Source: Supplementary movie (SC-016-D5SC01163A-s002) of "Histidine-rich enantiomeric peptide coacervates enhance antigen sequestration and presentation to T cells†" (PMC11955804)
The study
The authors make short synthetic peptides, (GHGXY)4 with X = leucine, valine or proline, in all-L or all-D amino acid form. In phosphate-buffered saline these separate into liquid droplets (coacervates). The authors compare droplet properties and test the droplets as carriers of cargo into cells.

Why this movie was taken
It belongs to the tests of droplet fluidity, in which droplets were imaged over time. It is most likely the leucine variant, (GHGLY)4, the video cited with Fig. S25; the file caption does not name the peptide, and whether it is the L or D form is not stated. No cells are present. The view is a single grey-scale transmitted-light panel, apparently without a fluorescent marker; droplets appear as round outlines. White arrowheads were added by the authors; the available text does not explain them. The printed clock runs from 0:00:00 to 0:26:37 (read as h:mm:ss) over 50 frames, roughly 33 s apart if evenly spaced. Scale bar 100 µm.

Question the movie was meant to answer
How do the droplets behave over time, individually and when they lie next to one another?

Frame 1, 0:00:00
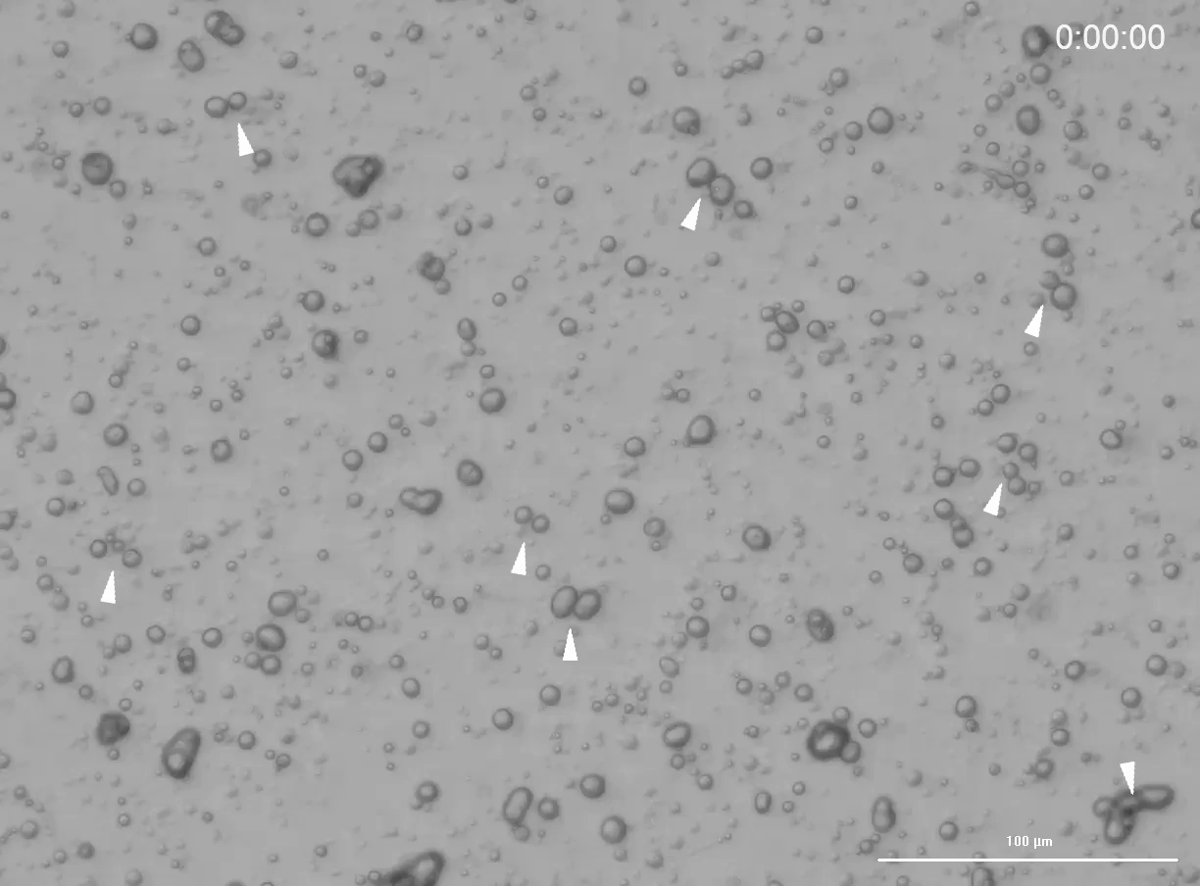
Each droplet is a peptide-dense liquid phase in equilibrium with dilute peptide in the surrounding saline. In related histidine-rich peptides modelled on squid-beak proteins, near-neutral pH leaves most histidines uncharged, so the chains repel less and cohere through tyrosine and histidine ring contacts and hydrogen bonds; the leucine side chains, if this is (GHGLY)4, would add hydrophobic attraction. Interfacial tension rounds a liquid droplet and drives touching droplets to merge, while internal viscosity resists. The movie therefore tests whether neighbours coalesce and how fast, or whether their material has become too viscous or gel-like to flow.

Phase separation has already happened: the field holds many droplets, from a few micrometres to about 10–15 µm across, visible by their refractive-index difference from the buffer. Most singles are round, as expected of material that was liquid when it formed. Several arrowed neighbours touch or nearly touch yet keep separate outlines, while unarrowed peanut-shaped and oblong bodies and the branched, arrowed cluster look like incomplete mergers. Those shapes suggest relaxation is slow, or has stopped, in at least some droplets, though one frame cannot separate the two. Dark inner outlines in a few large bodies could be trapped dilute phase or overlapping droplets.

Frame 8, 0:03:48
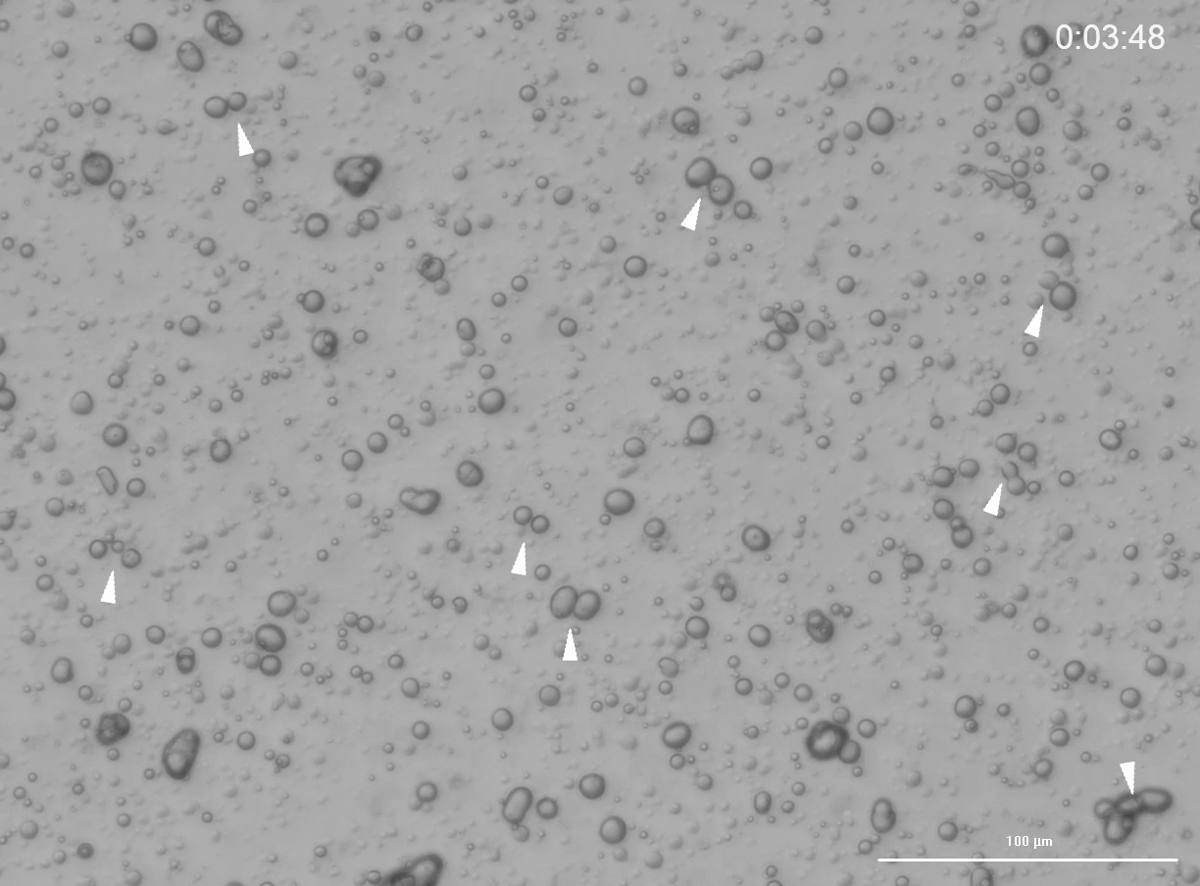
Most droplets are stuck to the chamber floor, and contact alone is not making them fuse quickly. Most arrowed pairs keep separate outlines for almost four minutes, so either viscosity is high relative to interfacial tension or a film, skin or gap keeps peptide from bridging. Already joined bodies do relax, though slowly: the branched cluster shortens by up to about 1 µm in roughly 27 µm and its blunt right arm begins to taper, while the peanut-shaped body smooths slightly. Tension is therefore moving peptide there, which argues against full gelation. Freely suspended droplets this small should visibly jiggle over minutes, so their fixed positions favour adhesion.

The population still grows by arrival: separate small droplets appear at full size in formerly empty places, most likely sinking from the buffer above because the peptide-rich phase is denser. Meanwhile about a third of the smallest settled droplets lose clear edge contrast, the largest almost none, and a small one in the arrowed right-hand cluster goes from round to lens-shaped beside its neighbour. That suggests peptide can flow, probably by wetting the floor, though a slight focus change could contribute to the fading.

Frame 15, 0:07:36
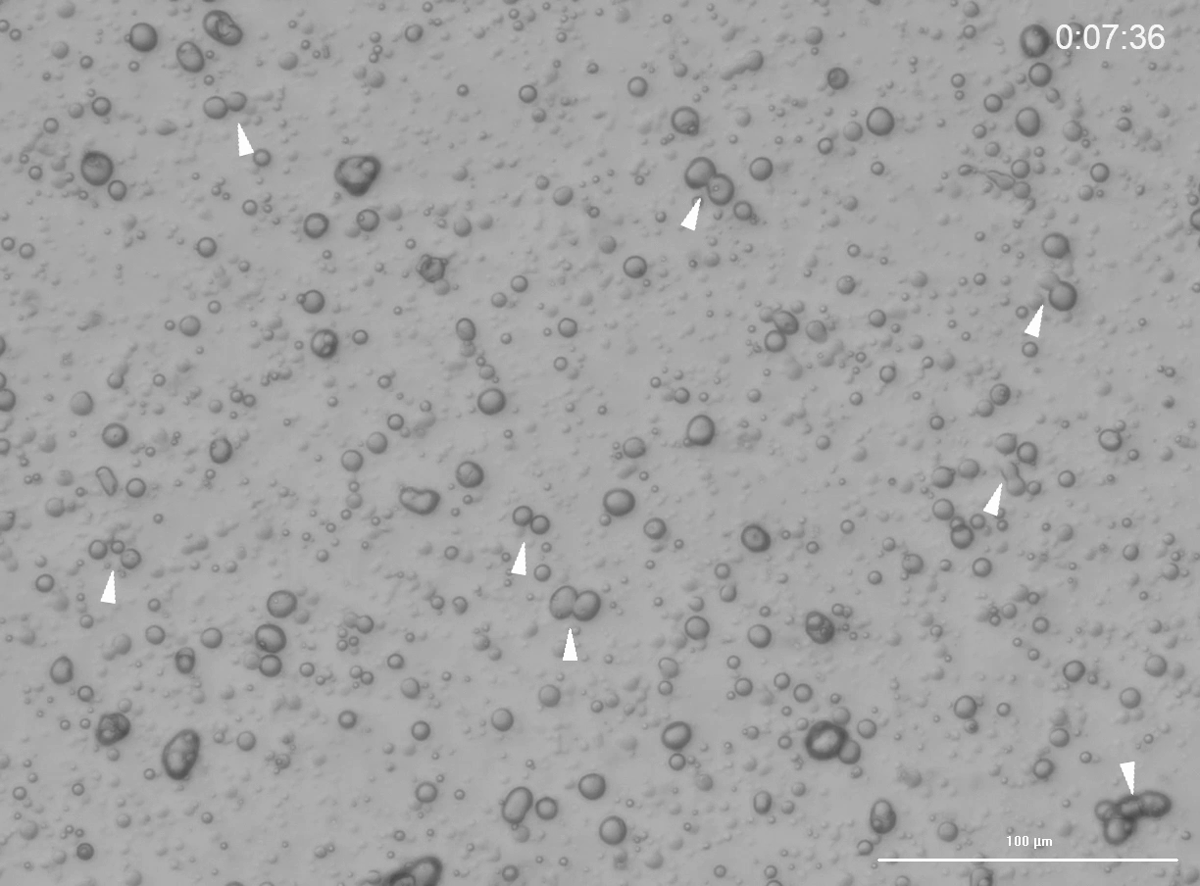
Settled droplets keep relaxing onto the floor. Nearly half of the smallest, about 4 µm across, lose at least a fifth of their edge contrast while widening by about 5%, whereas those over about 7 µm mostly stay crisp. That size dependence argues against the focus change I considered earlier, and widening argues against dissolution; most likely they are flattening as peptide wets the surface.

Sideways bridging is also starting. In the arrowed right-hand cluster the lens-shaped droplet's outline runs into its neighbour's, and the line between the upper right-hand arrowed droplet and its fainter neighbour thins. In the large lower-centre pair the dividing line loses most of its darkness, although the outer notch has hardly moved and the waist is still about 8 µm. The upper-central, upper-left and small central arrowed pairs keep clear dividing outlines, so the barrier differs between contacts; a thin film of dilute phase that must drain would fit, and so would a skin. Arrivals continue; a small droplet joins the group below the right-hand cluster and stays distinct. Near the top, a round droplet has just darkened and gained internal structure, probably because another is landing on it, favouring overlap for at least some inner outlines.

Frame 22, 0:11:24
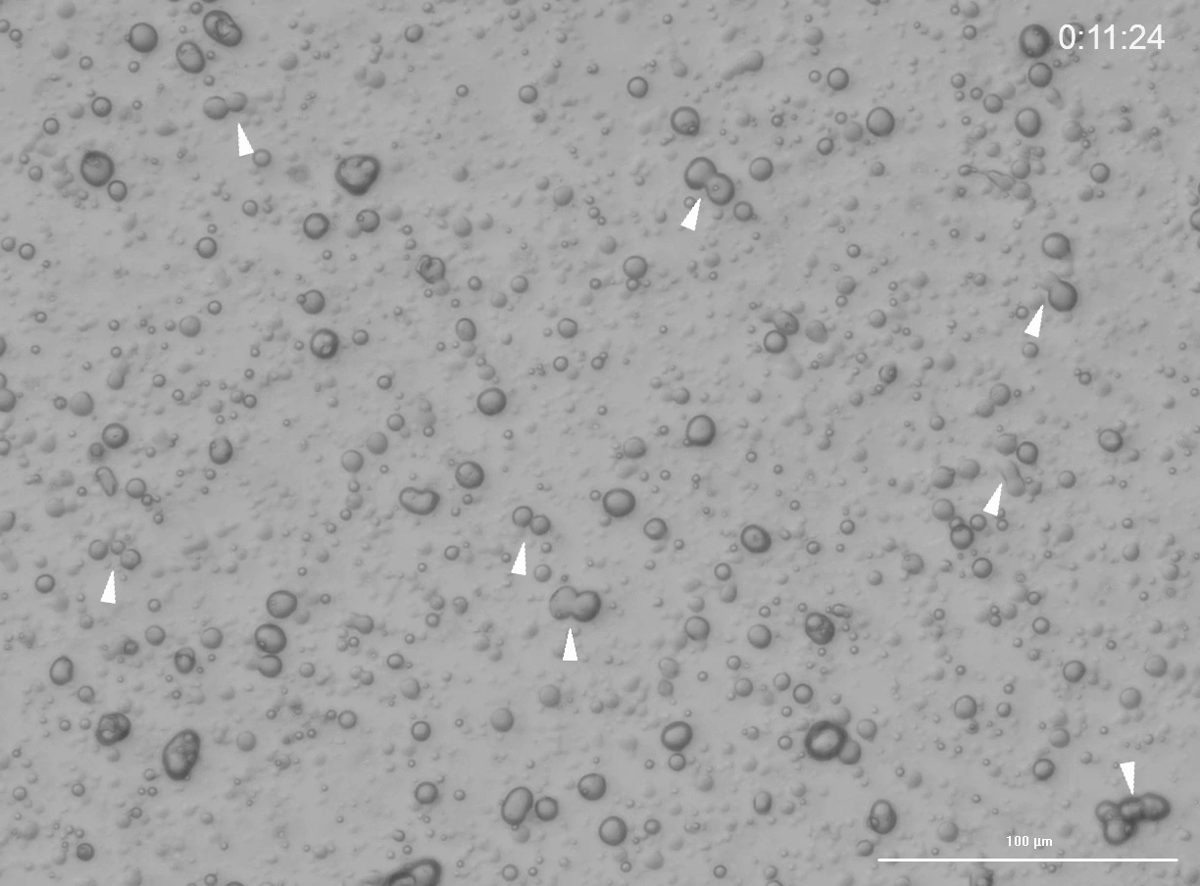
Coalescence is now clear in pairs that earlier only touched, so their interfaces were delayed rather than permanently blocked. In the large arrowed pair at lower centre, the dividing line is gone by about 8:41 and the waist begins to widen, from about 8 to about 9 µm, leaving a dumbbell. In the upper-central arrowed pair the dividing line fades progressively and is almost lost by 11:24. The upper right-hand arrowed droplet opens into its faint neighbour and forms a beak toward it, and the upper-left pair is blending, while the small central pair keeps its divider. A thin film of dilute phase probably has to drain or rupture before peptide can bridge the gap, which would make onset vary between pairs. This weakens my suggestion of a lasting skin. The dumbbell keeps nearly its full length, so rounding is slow: high viscosity, floor adhesion or both could hold it.

The landing near the top did not end in fusion. Half a minute after the round droplet darkened it is clear again, and a separate droplet about 4 µm across now touches its side and stays distinct, so the newcomer most likely slid off onto the floor. Contact from above too brief for the film to drain would explain this. Small arrivals and fading continue, consistent with ongoing wetting.

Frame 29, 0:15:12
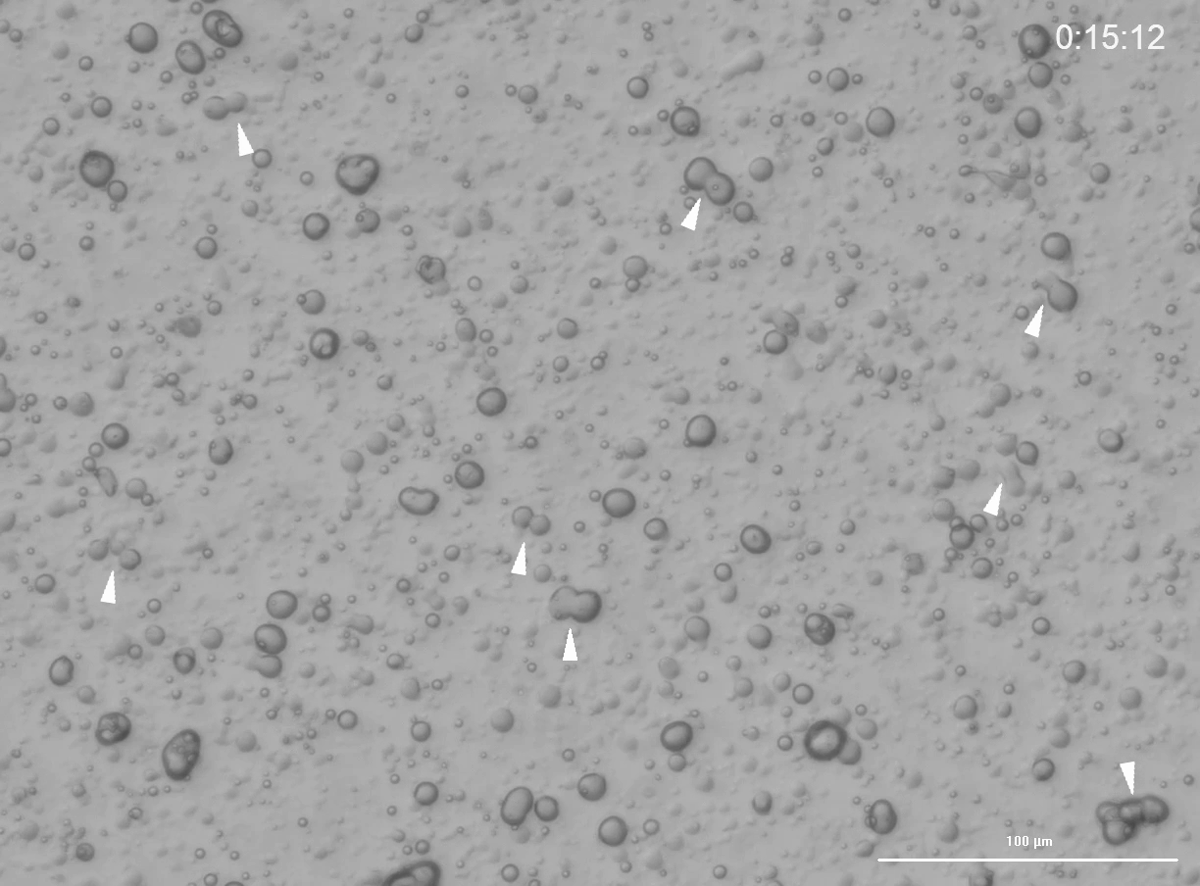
Coalescence proceeds slowly, and peptide keeps flowing across the new necks. The large lower-centre dumbbell fills in at its waist, to nearly 10 µm, while keeping almost its full length, so tension is driving flow there but overall rounding lags. The upper-central arrowed pair loses the last of its dividing line by about 13:35 and its outer notches become shallower: this pair is now joined in outline after more than ten minutes of contact. The beak of the upper right-hand arrowed droplet reaches further into its faint, flattened neighbour. The branched cluster shortens by about another micrometre and its internal boundaries soften, so it too is still flowing. In the small central pair the divider fades and the waist widens from about 4 to 5 µm, though the two lobes also spread on the floor, which would widen it as well.

Settling now has direct support: a dark, defocused droplet appears beside a large one at lower left and is crisp half a minute later, as if sinking into the focal plane. At upper left, two small droplets pass over a fading one and by 14:07 lie beside it on the floor, most likely the same two having slid off. High viscosity and floor pinning both remain possible causes of the slow rounding.

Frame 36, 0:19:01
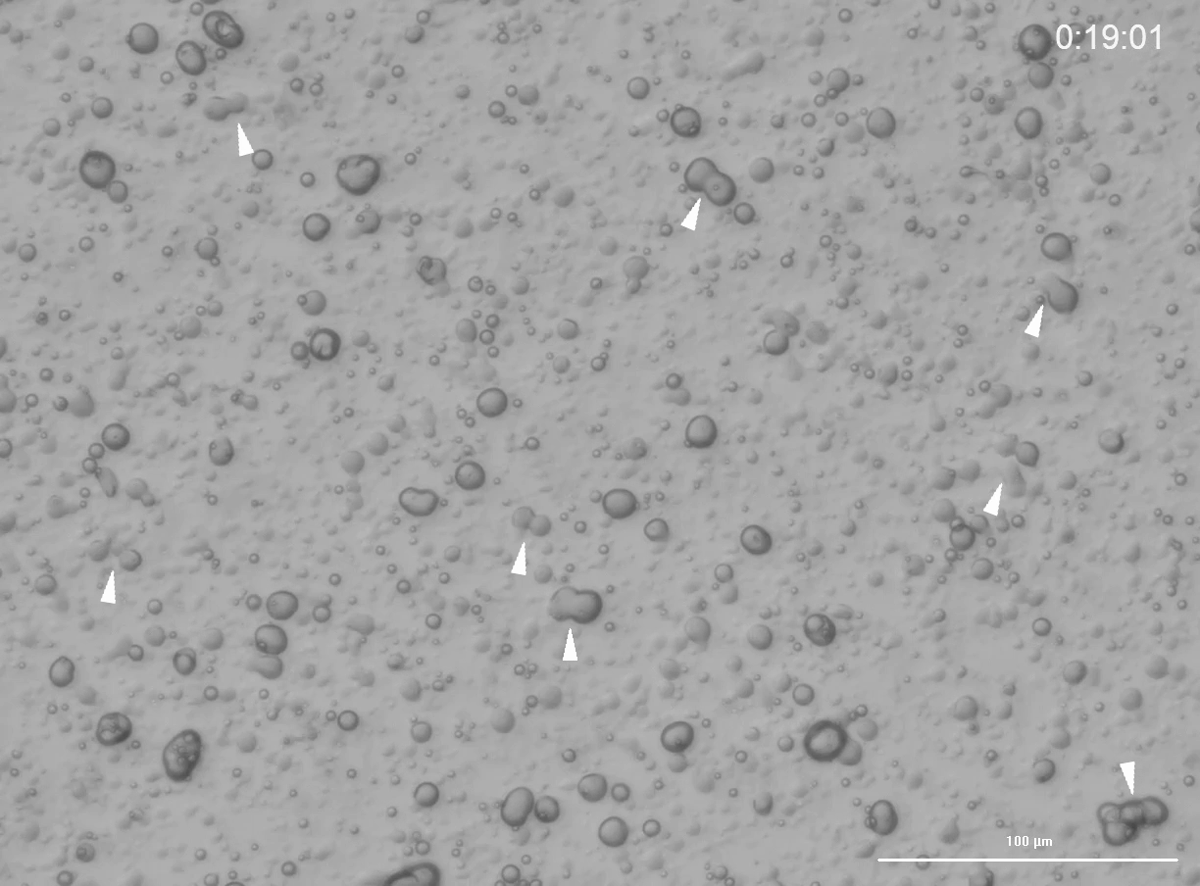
Peptide still flows through the joined droplets, at different rates. In the upper right-hand arrowed droplet the beak broadens, mostly within the first minute or so, and the neighbour joins it in a smoother, pear-shaped outline. The lower-centre dumbbell also keeps relaxing: its waist widens from just under to just over 10 µm and its upper notch becomes shallow, though it stays elongated more than ten minutes after joining. Tension is reshaping both, and viscosity and floor adhesion could each set the pace. The small central pair fades further and its waist widens, and the branched cluster shortens slightly again.

Two arrivals show that touching a settled droplet does not ensure fusion. A dark body over a faint, flattened droplet at left comes into focus as a small sphere, then is gone from on top by 16:18, when a droplet about 4 µm across first sits at that droplet's margin; it most likely slid off, and it stays distinct to the end of this interval. Another settles beside the ring-like droplet at upper left, comes into focus within about a minute, and keeps its own outline. These newcomers remain round beside older droplets, as expected if a film must drain before peptide can bridge.

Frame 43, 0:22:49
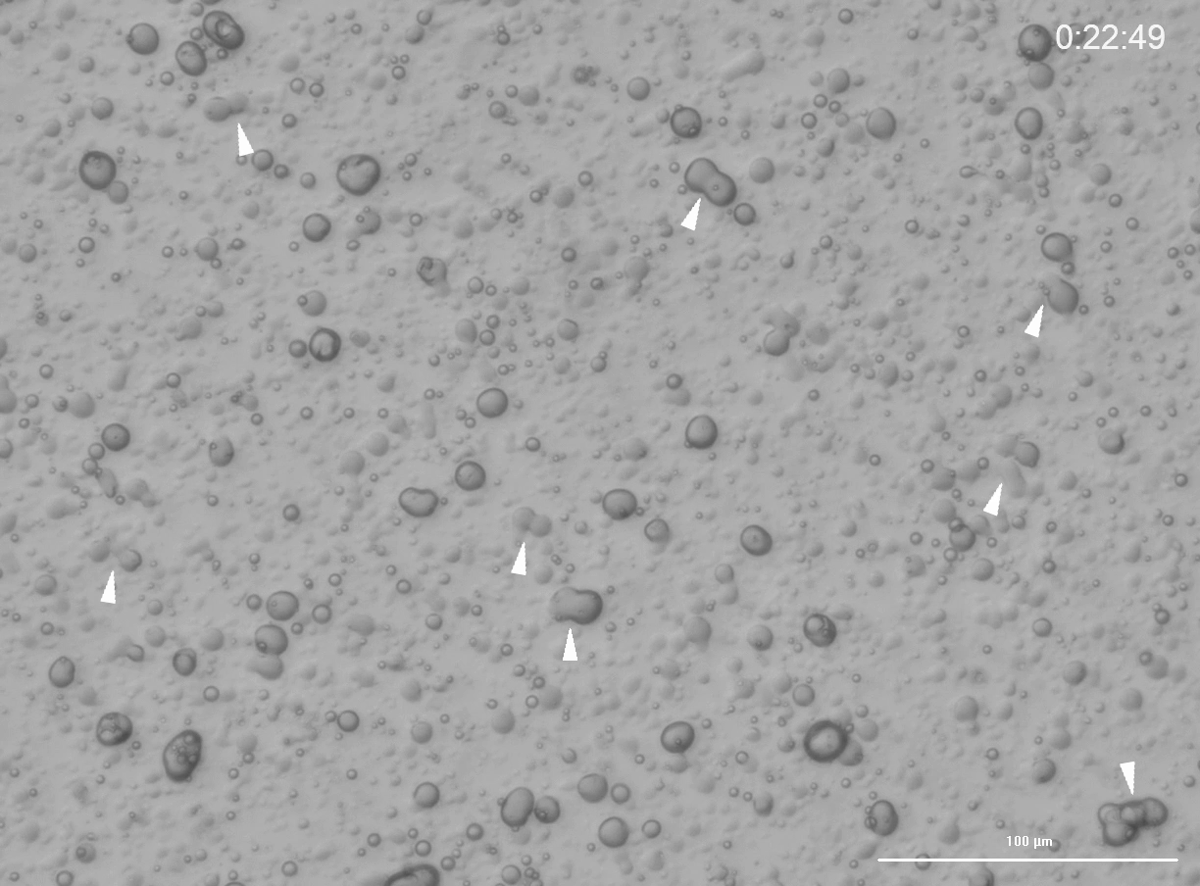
A late arrival now fuses by spreading. The small droplet that settled against the faint, flattened droplet at left was round at 19:01; by about 21:11 it has slumped to a lens and by 22:49 its outline is drawn out along its neighbour's margin. It took roughly five to six minutes from touching to blending, which fits a delayed bridge followed by wetting rather than droplets that have lost the ability to flow.

The older joined pairs relax only slightly. The lower-centre dumbbell's waist hardly changes at about 10.5 µm, and the upper-central pair remains one continuous two-lobed body. The beak of the upper right-hand arrowed droplet broadens a little but the outline stays pear-shaped, and the notch in the heart-shaped droplet at upper left softens slightly. The branched cluster changes by less than a micrometre, continuing its slow compaction. The small central pair grows fainter still while its waist widens to about 6 µm, consistent with peptide spreading on the floor and probably bridging. Small droplets keep settling, several remaining separate beside older ones, so the supply from above is not exhausted.

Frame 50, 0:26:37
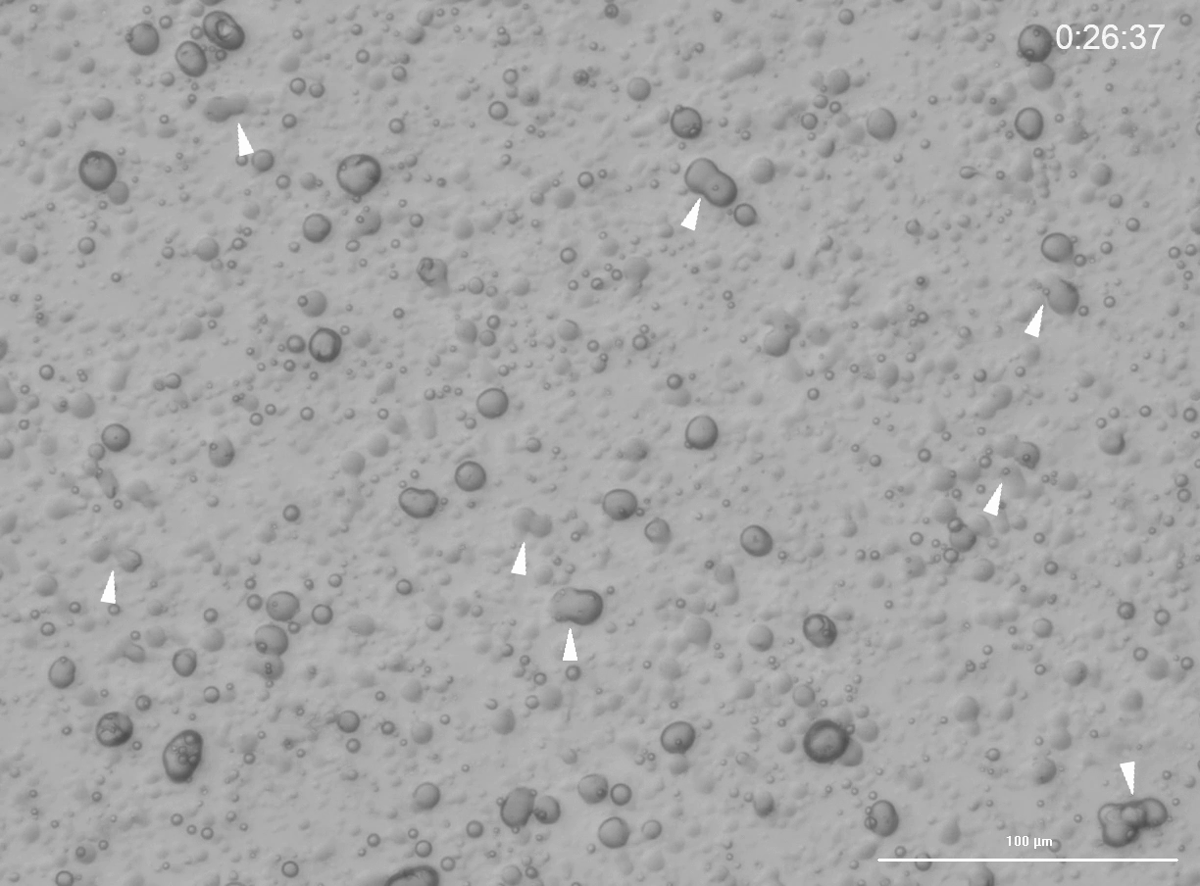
Wetting and supply from above continue, and the joined bodies relax very slowly rather than stopping. The lower-centre dumbbell's waist reaches about 11 µm, against about 8 µm before it joined, but the body is still elongated some eighteen minutes later. The upper-central pair also keeps two lobes with no dividing line between them; the outline alone does not show that the interiors have mixed. The upper-left arrowed pair is now a fainter, more continuous oblong. The small central pair is two pale, overlapping lobes with a waist of about 6.5 µm, consistent with spreading and partial joining.

Settling continues: a droplet beside the lower right cluster arrives as a blur and is sharp about half a minute later. In the right-hand cluster a small droplet lands on a crisp older droplet above the arrowed pair and keeps its own outline for about two minutes, so a droplet can rest on another without fusing.

Over 26 minutes, then, many of these droplets behave as slow liquids, with fusion and rounding probably limited by film drainage, viscosity and adhesion. Even the branched cluster has shortened, from about 27 to about 24 µm, so complete gelation there is unlikely, although stiffening with age is possible: droplets of a related peptide, GY23, stiffened more than tenfold in 30 minutes under other conditions (PMC10766971).

